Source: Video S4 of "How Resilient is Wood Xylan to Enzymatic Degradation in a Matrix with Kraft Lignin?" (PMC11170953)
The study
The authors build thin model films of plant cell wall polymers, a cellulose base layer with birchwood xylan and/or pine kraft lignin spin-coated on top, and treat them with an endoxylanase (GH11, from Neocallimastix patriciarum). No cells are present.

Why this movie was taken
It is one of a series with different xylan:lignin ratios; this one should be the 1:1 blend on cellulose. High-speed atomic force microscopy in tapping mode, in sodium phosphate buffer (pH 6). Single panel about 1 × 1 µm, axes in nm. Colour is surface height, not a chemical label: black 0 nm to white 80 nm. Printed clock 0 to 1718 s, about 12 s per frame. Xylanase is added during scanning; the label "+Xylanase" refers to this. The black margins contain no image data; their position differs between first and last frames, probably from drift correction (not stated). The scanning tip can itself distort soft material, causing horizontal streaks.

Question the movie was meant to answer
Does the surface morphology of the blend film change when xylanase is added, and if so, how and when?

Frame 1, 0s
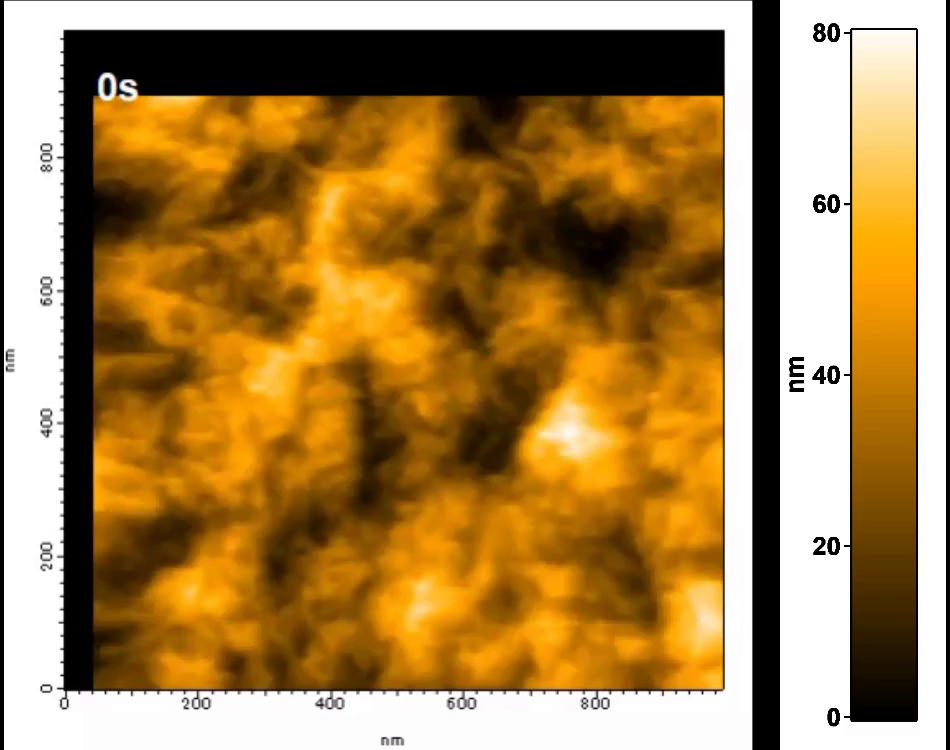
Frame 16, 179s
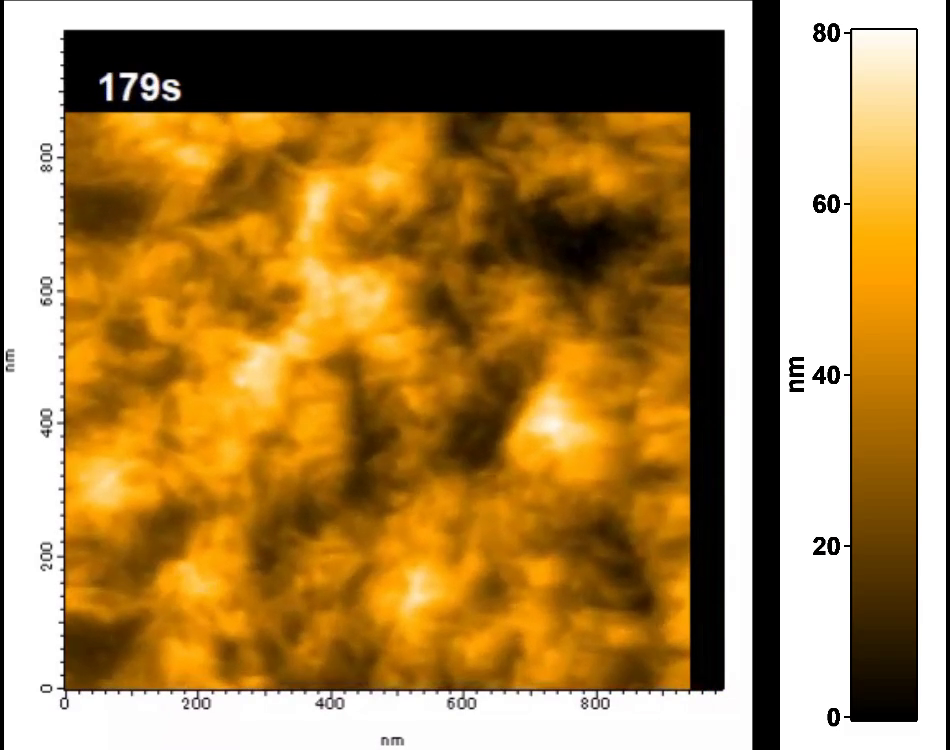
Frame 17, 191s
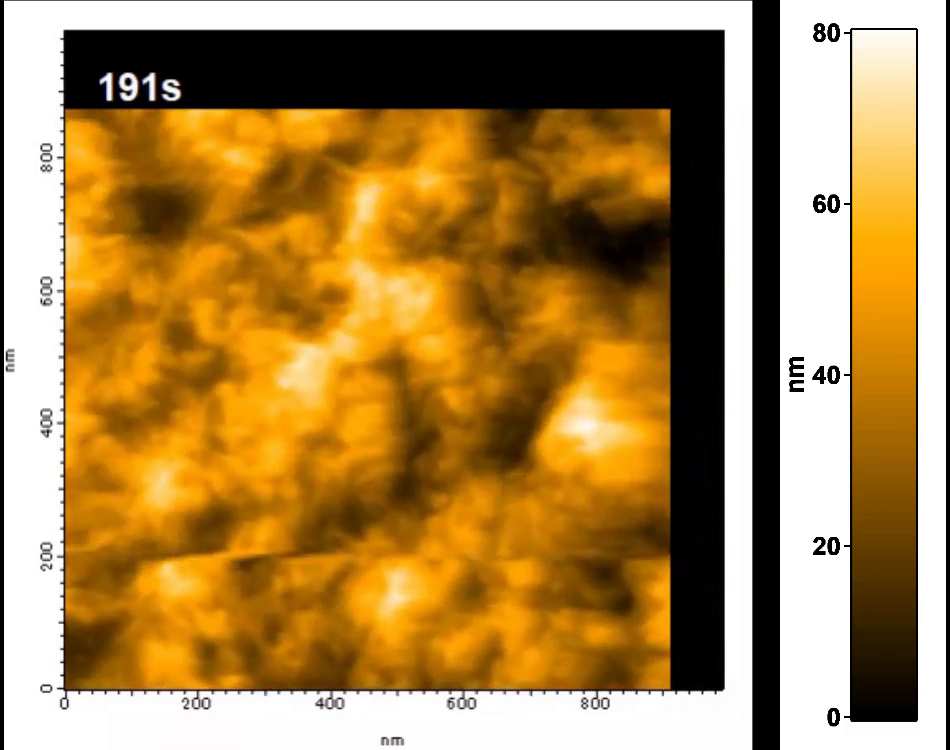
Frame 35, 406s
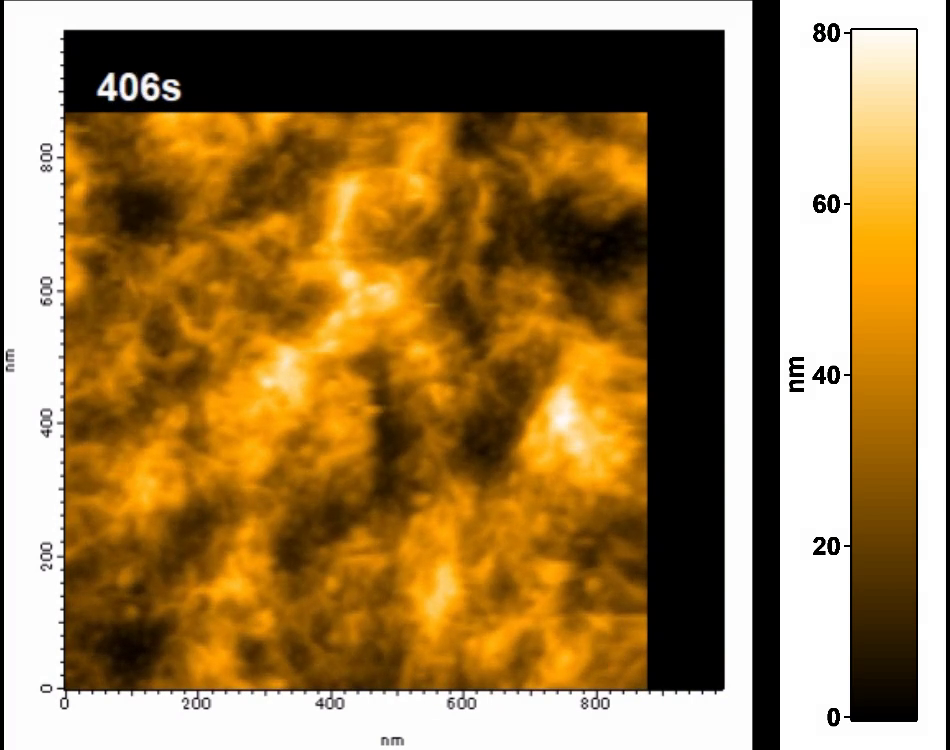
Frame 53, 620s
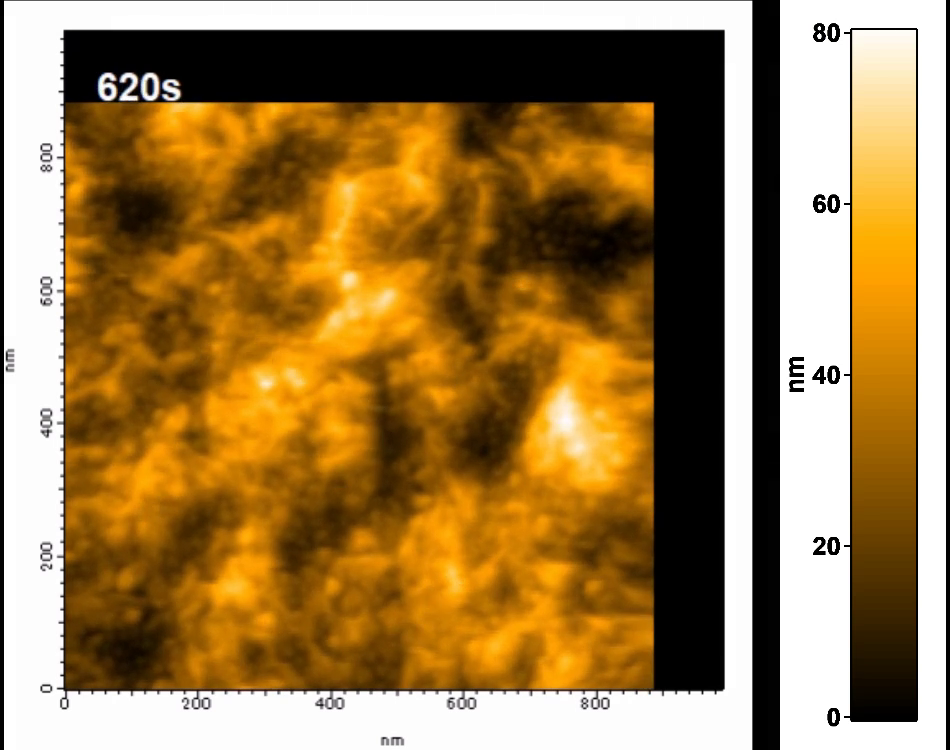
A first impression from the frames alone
The deepest places at the start are no longer the deepest at the end, which hints at hidden bulk thinning. Seen: in the first scans the large hollow and the central pits are the lowest ground, near the bottom of the scale. By 1515-1718 s their fine-grained floors read as mid-dark ground close to the level of their neighbours. The darkest places are now new pits, such as the one beside the vanished point and the triangular one where the tall block stood. Inference: each scan is re-levelled, so uniform loss of blend would be invisible except against a floor that does not erode. Old floors rising relative to their surroundings is what general thinning around a resistant floor would look like. The notes conclude there was no layer removal, but the levelled images may be unable to exclude it. New pits that read deeper than the old floors would also mean the floors are not simply the bottom of the film, or that the base layer is uneven. Tip change and rescaling are rival explanations.

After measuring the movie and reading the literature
Deepest spots swap places as film is lost
After xylanase was added to xylan–lignin films, all six measured low floors (three movies) became shallower relative to the film, and in two of three movies new ground deeper than the old floor appeared, best explained by patchy loss of the surrounding film.

What cannot be decided comes first. There is no raw height, no chemical label and no equally long enzyme-free scan, so enzyme and tip cannot be separated. Floor grain survived enzyme addition in only 3 of 6 floors tested.

The observation itself is right. In the 1:1 film the large hollow lay 26 nm below the scan median before xylanase, among the lowest 0.7%; at the end it lay 17 nm below, at the 7th percentile. The tall block, 43 nm above the median, became a pit 19 nm below it. Another high spot fell from +17 to -22 nm. Both ended below the hollow floor.

Each scan has its own zero, so either floors rose or film fell. For falling film: the hollow and the right central pit kept their height difference (7-8.5 nm) while both became 9-11 nm shallower. The hollow's grain is recognisable before and after (0.67; highest chance match 0.37). The right pit passes only just and the left pit fails. Of 28 persistent patches among 528, 23 moved with the floors and five did not. A blunter tip would not dig narrow new pits.

Against the persistent patches, the film lost a median of about 6 nm and a mean of about 11 nm, very unevenly: half the area fell over 5 nm, a twentieth over 40 nm, and an eighth rose. "Bulk thinning" is the wrong picture; patchy loss is better.

Not all of it follows the enzyme. A 4-5 nm step came near 370 s, before addition. Judged along the same scan rows, the hollow shallowed by 9 nm before enzyme and 4 nm after. By field and ring measures the rate rose clearly after addition. The hollow's grain was unsteady before enzyme.

All six floors in the three blend-plus-xylanase movies became shallower. New ground below the floor reached 3.9% of area in the 1:1 film and 18% in 2:1, but only 0.7% in 1:2. Controls drifted little: 2 nm without enzyme, 0.4 nm for lignin with xylanase.

The source paper already concludes that xylan was removed down to cellulose, leaving cracks in lignin, and Fig. 4 draws xylan plugs below the lignin level, which predicts the swap. It does not follow the floors. A resistant AFM height marker is known from cellulose. What is new is modest: the swap followed in time, in two of three movies.

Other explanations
1. Uniform hidden thinning, the first reader's wording (0.06): the change is patchy. A loss shared equally by floors and film cannot be tested in these data.

2. Scanning force alone (0.1 as sole cause; very likely a helper): for it, the pre-enzyme step and slow drift, the larger pre-enzyme change in the same-row measure, the 2 nm drift in enzyme-free S1, and the authors' own warning. Against it, the rate rises 3- to 19-fold after enzyme and the ring is flat before enzyme from frame 40.

3. Tip wear (0.05): a blunter tip should fill narrow pits, but new narrow pits are deeper and hollow-floor contrast rises from 2.0 to 2.95 nm. A sharper tip or an uncovered floor fits that rise but does not make hollows shallower.

4. Display scale or levelling (0.04 alone): a fixed scale or plane cannot swap a tall block and a floor. Plane refit leaves the loss unchanged (median 6.2, mean 10.9 nm). The size does depend on reference: 4 nm same-row, 9 nm field, 14 nm ring.

5. Floors swelling or taking up enzyme (0.03): needs about 10 nm. The paper's lignin gain is 0.3 nm, and in S6 low ground changes only -3.06 to -2.69 nm.

6. Regression to the mean from choosing low places: the same automatic choice drifts about 2 nm without enzyme (S1, S4 before), against 12 nm (S4) and 27 nm (S3) with it. In S5 it is 1.2 nm before and 8 nm after. It may add a little to every figure; height before and change correlate at -0.78, which regression also contributes to.

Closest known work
Nearest overall: PMC11170953 (source; opened). Same films; reports removal, cracks and the plug model. Left as new: the floors followed in time, the swap of deepest places (2 of 3 movies), and a relative loss map for S4.

PMC4276861 (opened): in situ AFM of cellulose degradation in which a slowly degraded crystallite served "as a height marker to follow degradation of the surrounding material". Same logic of a resistant reference; other polymer and enzymes, and the marker stands high, not low.

PMC4464460 (opened): spin-coated PS/PMMA blend, both phases touching the substrate; selective dissolution of one leaves holes. Same principle, with solvent and no time course.

PMC11898079 (abstract opening only, not opened): HS-AFM of single xylans with GH11 xylanase; not a blend film.

Six searches found no other time-resolved AFM of xylanase on a xylan-lignin film.

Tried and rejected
- Uniform thinning: rejected by the patchy change map.
- "All floors stay as fixed landmarks", my first wording: withdrawn. Size-matched nulls supported 3 of 6 floors.
- Wider central region as textured marker: rejected (0.07 from frame 79/80 to 145).
- Floor grain as a marker before enzyme: rejected for S4 (0.37 against 0.75 elsewhere).
- In S5 the grain match at the last pre-enzyme frame (0.44 and 0.15) is no better than film (0.51 and 0.10).
- Simple brightness: not used, because each frame is shifted so its lowest ground sits near zero.
- Hollow near the left edge: not used, edge distorted and tilted.
- First margin detection failed; those statistics were discarded.
- S3 frame 9 (+15.7 nm) is taken as a spoiled frame near injection and not used.
- Patches overlap, so 28 is not 28 independent sites.

